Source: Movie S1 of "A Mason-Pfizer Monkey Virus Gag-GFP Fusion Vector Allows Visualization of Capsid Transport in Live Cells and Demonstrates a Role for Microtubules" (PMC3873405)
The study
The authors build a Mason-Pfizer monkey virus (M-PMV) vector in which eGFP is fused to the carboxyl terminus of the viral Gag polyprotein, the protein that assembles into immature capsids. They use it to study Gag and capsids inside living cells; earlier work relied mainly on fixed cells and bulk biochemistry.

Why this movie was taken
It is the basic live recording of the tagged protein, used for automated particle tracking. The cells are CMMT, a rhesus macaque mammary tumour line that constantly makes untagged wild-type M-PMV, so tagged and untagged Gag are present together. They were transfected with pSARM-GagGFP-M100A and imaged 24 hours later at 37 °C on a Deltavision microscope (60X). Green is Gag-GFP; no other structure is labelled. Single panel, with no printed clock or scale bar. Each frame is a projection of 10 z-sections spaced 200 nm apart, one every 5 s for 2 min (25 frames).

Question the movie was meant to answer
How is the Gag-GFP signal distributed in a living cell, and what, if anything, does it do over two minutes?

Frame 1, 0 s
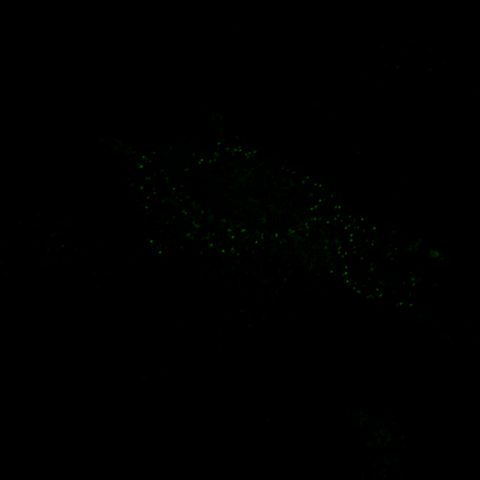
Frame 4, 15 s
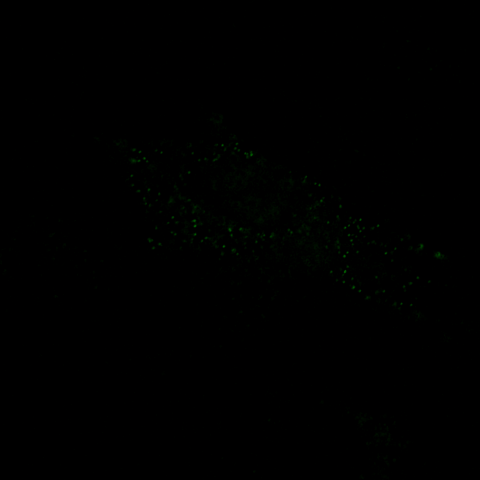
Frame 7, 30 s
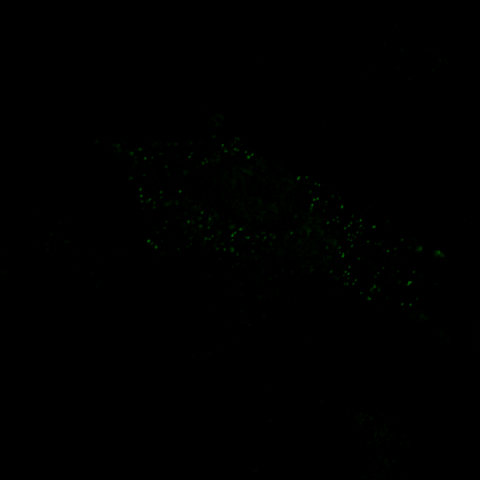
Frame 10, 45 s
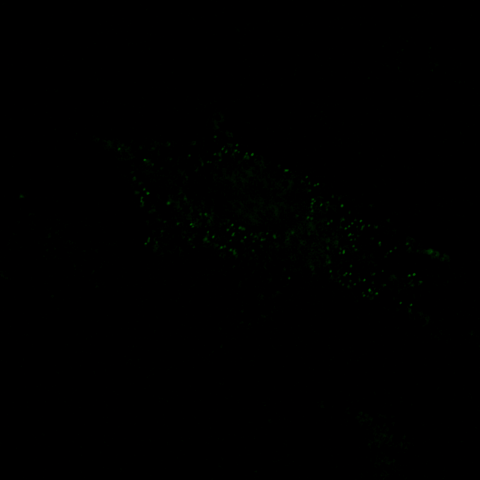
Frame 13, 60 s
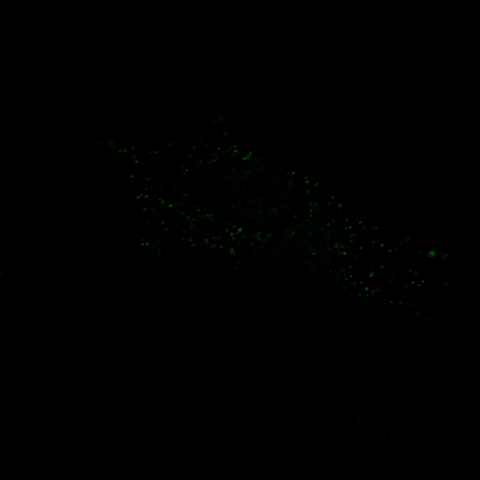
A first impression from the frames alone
One Gag-GFP particle may switch from held, to a fast inward run, to held again beside the diffuse Gag pool. Frames: an isolated punctum recurs at nearly one place below the main body in several frames up to 45 s (clearest at 40 and 45 s, with weaker spots nearby at 0, 20 and 25 s). It is dim or drawn out at 50 s. From 55 s a punctum lies farther in, beside the diffuse pool, and a spot is seen at almost the same place in most later frames, including 65-70 s and 90-120 s. The notes describe the run and a lingering, but not that the end position stays occupied for about a minute. Known: M-PMV Gag has a dynein-engaging signal, but assembled capsids are expected to travel outward. Inference: an assembled particle may still be carried inward and captured at the pericentriolar region, which would make traffic two-way. Identity across 45-55 s is the weak link.

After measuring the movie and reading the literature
Viral particle appears to run inward and linger
In one cell, a glowing viral-protein spot left its site away from the nucleus just as a spot about 5 micrometres further in appeared beside the diffuse pool of the same protein and stayed for at least 65 seconds; it is probably one particle, but brightness does not match well, and two-way movement is already in the paper.

Immature M-PMV capsids form near the centrioles and must reach the plasma membrane. The first reader suspected that one particle ran the other way and was captured. The handover between two sites is real; that it is one particle is likely, not proven; capture is not shown. The claim rests on one event in one cell.

First, what went against it. The spot is brighter after the move than before (mean 236 against 124, p = 0.0005; p = 0.006 using only the brighter early frames), although the last two early frames overlap the later range. The faint spot at 50 s, which looked drawn out, is not stretched along the path: 19% of comparable spots are as elongated, and its long axis lies almost across the run. Another spot, nearer to the end site, vanishes at the same time. The two-particle rival therefore keeps about 0.3.

What supports one particle is the timing and the geometry. The start site is occupied up to 45 s and empty from 50 s. The end site has no bright spot in the 11 earlier frames and one in 14 of 14 later frames; the two are never both bright. Persistent appearances are rare in this movie (2 by my test). All positions fall in a band about 0.8 um wide along 6.5 um, and later movement runs within about 13 degrees of the approach line. The implied run is about 5.0 um in 10 s, its fastest step 0.72 um/s.

'Held' is the wrong word. The arrived spot slides along its line and is less confined than most tracked particles. That is shuttling, not anchoring. The cell as a whole shows no consistent inward flow. In the tubulin movie, 10 of 16 picked runs head toward the tubulin-dense edge and 5 away; the one I checked by eye is genuine. The track, motor, pool identity and assembly state of this spot are untested: only Gag is labelled.

The paper already reports bidirectional, stop-and-go movement at this speed and retrograde runs on tubules. Fig 5A appears to plot the end site as its own track without the run (registered by hand). Later work saw mutant-Env vesicles oscillating near the nucleus in cells co-expressing this Gag-EGFP. What remains is one probable example of an inward run followed by at least 65 s at the pool's edge: an ordinary instance of known transport. Fast 3D imaging with a labelled centrosome would settle identity.

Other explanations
1) Two particles, about 0.3 in total. 1a: the start spot leaves focus as another surfaces at the end site. 1b: the end spot came from (329,262), which vanished after 45 s only 19.6 px away. For: the brightness difference, the weak intermediate, a projected stack of about 2 um. Against 1a: exact timing, and only 2 persistent appearances in the movie by that test. Against 1b: its nearly horizontal path does not match the end-site shuttling line, and it leaves the start spot's simultaneous loss unexplained.
2) Noise, drift or compression (below 0.02): DoG up to 25 over pool sd 1.75, while a neighbour at (330-331,270-271) stays within about 1 px from 25 to 75 s.
3) True capture at the assembly site (about 0.1). For: mean distance to the pool centroid falls from 6.36 to 2.05 um. Against: continued shuttling; radius of gyration 3.4 px against a median of 2.0 and 90th percentile of 4.2 in 64 other tracks, so it is looser than most.
4) The spot is Gag on an endosome rather than a free capsid: compatible with the best explanation and not excluded.

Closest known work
PMC3873405 (source, opened) is the nearest: bidirectional stop-and-go, same speed, retrograde runs. Left as new: only the individual example of a probable inward run followed by at least 65 s beside the Gag pool.
PMC6212865 (opened, passages): the same Gag-EGFP on Env vesicles in COS-1; one vesicle moves to the plasma membrane, and mutant-Env (I18A) vesicles are 'oscillating near the nucleus'. Close to the end-site behaviour; no inward run then stay in the passages read.
PMC4829213 (opened, passages): RNAs with the M-PMV export element move bidirectionally at or near the MTOC, about 0.6 um/s; RNA rather than Gag particles.
PMC7232228 (opened; hits only in its reference list): nothing specific used.
PMC4486188 (abstract only): MMTV Gag targeting to the pericentriolar region.
Pereira 2014 Virology and Sfakianos 2003 Traffic: known only through citations; not found in PMC by my searches.

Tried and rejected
'Drawn out along the run at 50 s' as evidence: rejected. Intensity matching as evidence of identity: came out against. Unusually tight confinement at the end: rejected. Net inward flow in the cell: none consistent (inward v outward >10 px: 3 v 5, 16 v 10, 40 v 42 at link limits of 6, 10, 22 px). Automatic linking: 6 and 10 px do not join the sites, 22 px mislinks, so the track was assigned by hand from listed peaks, which favours a smooth path.

